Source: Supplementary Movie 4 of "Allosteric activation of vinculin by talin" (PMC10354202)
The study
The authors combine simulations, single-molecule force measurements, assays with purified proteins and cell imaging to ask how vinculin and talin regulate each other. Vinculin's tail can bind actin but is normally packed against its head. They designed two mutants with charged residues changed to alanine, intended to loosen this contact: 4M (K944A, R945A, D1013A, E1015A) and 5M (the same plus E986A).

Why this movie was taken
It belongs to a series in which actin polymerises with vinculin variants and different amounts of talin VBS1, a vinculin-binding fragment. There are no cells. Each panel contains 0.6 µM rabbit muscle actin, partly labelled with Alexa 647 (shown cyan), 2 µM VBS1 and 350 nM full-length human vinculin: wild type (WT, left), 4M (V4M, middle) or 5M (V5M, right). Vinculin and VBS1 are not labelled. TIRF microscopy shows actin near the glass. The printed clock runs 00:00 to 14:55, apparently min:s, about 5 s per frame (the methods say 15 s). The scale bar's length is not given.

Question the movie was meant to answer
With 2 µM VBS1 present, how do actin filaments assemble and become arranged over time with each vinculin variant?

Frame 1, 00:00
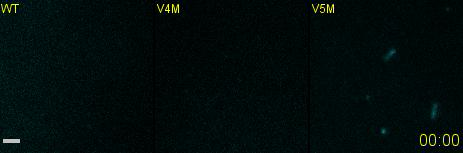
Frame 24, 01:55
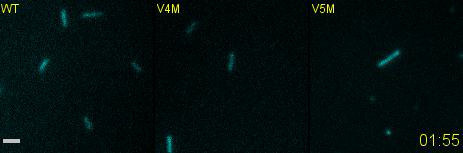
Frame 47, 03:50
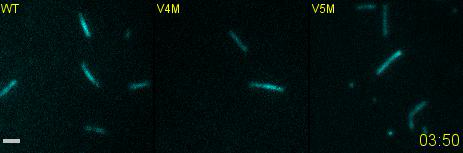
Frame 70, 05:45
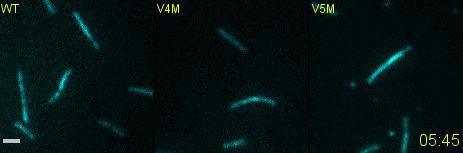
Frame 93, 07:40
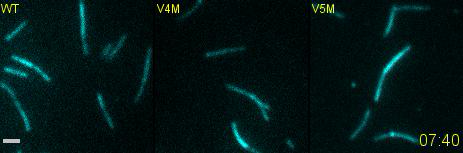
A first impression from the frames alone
Immobile puncta, prominent only with V5M, become capture points for actin and organise the later network. Seen: V5M has stationary spots from frame 1, and another settles left of the persistent rod between about 03:20 and 03:50. None elongates. I see no comparable long-lived spots with WT or V4M. A filament is held across the bright spot from about 06:25. A short filament's tip reaches the left spot at 11:30. From about 11:55 the bright arrival's end lies on that same spot, with thinner filaments swinging about it. The final loop and arm therefore run through or near two pre-existing spots. A third, dimmer spot is approached by the rod's tip near 07:10 without lasting capture, so not every spot holds actin. Inference: the spots may be surface-bound clusters of opened vinculin with some actin. If so, V5M could organise actin by anchoring it as well as by crosslinking it, which the notes treat as a side issue. Denatured actin or dirt on one coverslip is the plain alternative.

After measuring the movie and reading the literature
Two fixed specks where actin filaments stay
In one mutant-vinculin recording, actin filaments stayed at two of four fixed bright specks, but such specks also occur with another variant, where filaments stayed no more often than at other places, so ordinary sticking to the glass explains it as well.

What cannot be settled comes first. Whether the specks contain vinculin cannot be tested, because vinculin is unlabelled, and actin alone was filmed only at a crowded stage. The one replication test that could be run came out against the idea: in Movie 2 V4M, filaments were held in 2 of 27 contacts at specks and 37 of 676 elsewhere.

In the V5M panel of Movie 4, four small actin-labelled specks move only with the stage, so they sit on the glass. The left one lands abruptly at frame 43, and neither it nor the bright one grows a filament. Filaments stay at two of the four. One crosses the bright speck at frame 73, leaves, returns and remains from 77/78 to the end. At the left speck, tips come close without staying until frame 141, when one stays and a thick bundle joins it. In this panel, 4 of 13 contacts at specks lasted at least 20 frames, against 20 of 327 at grid points. That excess is weak: it includes the events that prompted the question, and the two holds at the dim speck belong to the rod's tip and the crowded late network.

I earlier read the bright speck as a sharp hinge. With its own light removed, the filament's left arm still begins to swing at the speck, but the filament is just as still or stiller to the right, so a second hold, or a held stretch, is as likely.

The wider claims fail. Bright specks do not follow V5M: V4M without VBS1 has as many, while two other V5M panels have at most one each. Movie 5 repeats the same V5M recording. A WT node in Movie 2 is also fixed for 149 frames. The thick bundle arrives ready-made and the network's main crossing is about 11 px from the nearest speck, so the specks are at most docking points.

Sticky actin-containing specks on imperfect glass are the plainest explanation, with chance overlap a serious rival. Persistent actin is scarcer with actin alone, which keeps a vinculin contribution possible.

The source paper measures bundling only; Fig. 5, Supplementary Fig. 10, the movie descriptions and the searched text do not treat specks. Immobile talin-vinculin spots that capture actin are already in print (PMC11532549; also PMC7682986). What would decide it is labelled vinculin, a vinculin-free control at matched density, and contact outcomes over many coverslips.

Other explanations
1. Chance overlap with inert specks, the hold being elsewhere on the filament or glass. For: no enrichment in Movie 2 V4M; quiet segment to the right of the bright speck; few events. Against: 4 of 13 v 20 of 327 in Movie 4, and the free arm begins at the speck. About 25%.
2. Surface clusters of opened vinculin. For: surface vinculin-VBS1 catches actin in print; persistence is low with actin alone. Against: bright specks nearly absent in two other V5M panels, and present without VBS1 in V4M; vinculin unlabelled. About 10%.
3. Stuck short or capped actin seeds. For: actin-labelled, not elongating. Against: does not by itself explain side holding. About 5%.
4. Drift or scaling: specks share one drift path, so they are real; panel contrast could still hide faint specks, so brightness comparison between panels is weak.

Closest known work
Nearest: PMC11532549 (opened at keyword passages): talin-vinculin mutant complexes immobilised nonspecifically on PLL-PEG glass form spots that nucleate filaments and transiently capture and cap existing ones. Same: immobile spots holding actin. Differs: both proteins labelled, deliberate immobilisation, barbed-end capture.
PMC7682986 (opened at keyword passages): PEG-silane glass, VBS1 patterns recruit vinculin, and immobile vinculin on bundles engages mobile filaments. Differs: deliberate, WT vinculin, no chance puncta.
PMC7384861 (opened at keyword passages): talin plus vinculin recruit actin to PI(4,5)P2 membranes; no puncta.
PMC3281059, PMC3635976: search hits, not opened.
Left as new: only that filaments stayed at two unlabelled-composition specks in one 5M recording.

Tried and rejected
V5M specificity: rejected by counts over 12 distinct panels. Movie 5 V5M as replicate: same footage. Dwell at specks v grid: excess in Movie 4 only, none in Movie 2 V4M; points along one filament are correlated, the node at (173,44) could not be included, and the 233,78 speck's long run may reflect a poor light template. Unique hinge at the bright speck: not upheld after subtracting its light. Persistent-pixel map: confounded by bundling and density. Speck elongation: none seen. Cannot be run here: vinculin label, vinculin omitted at matched density, many coverslips.

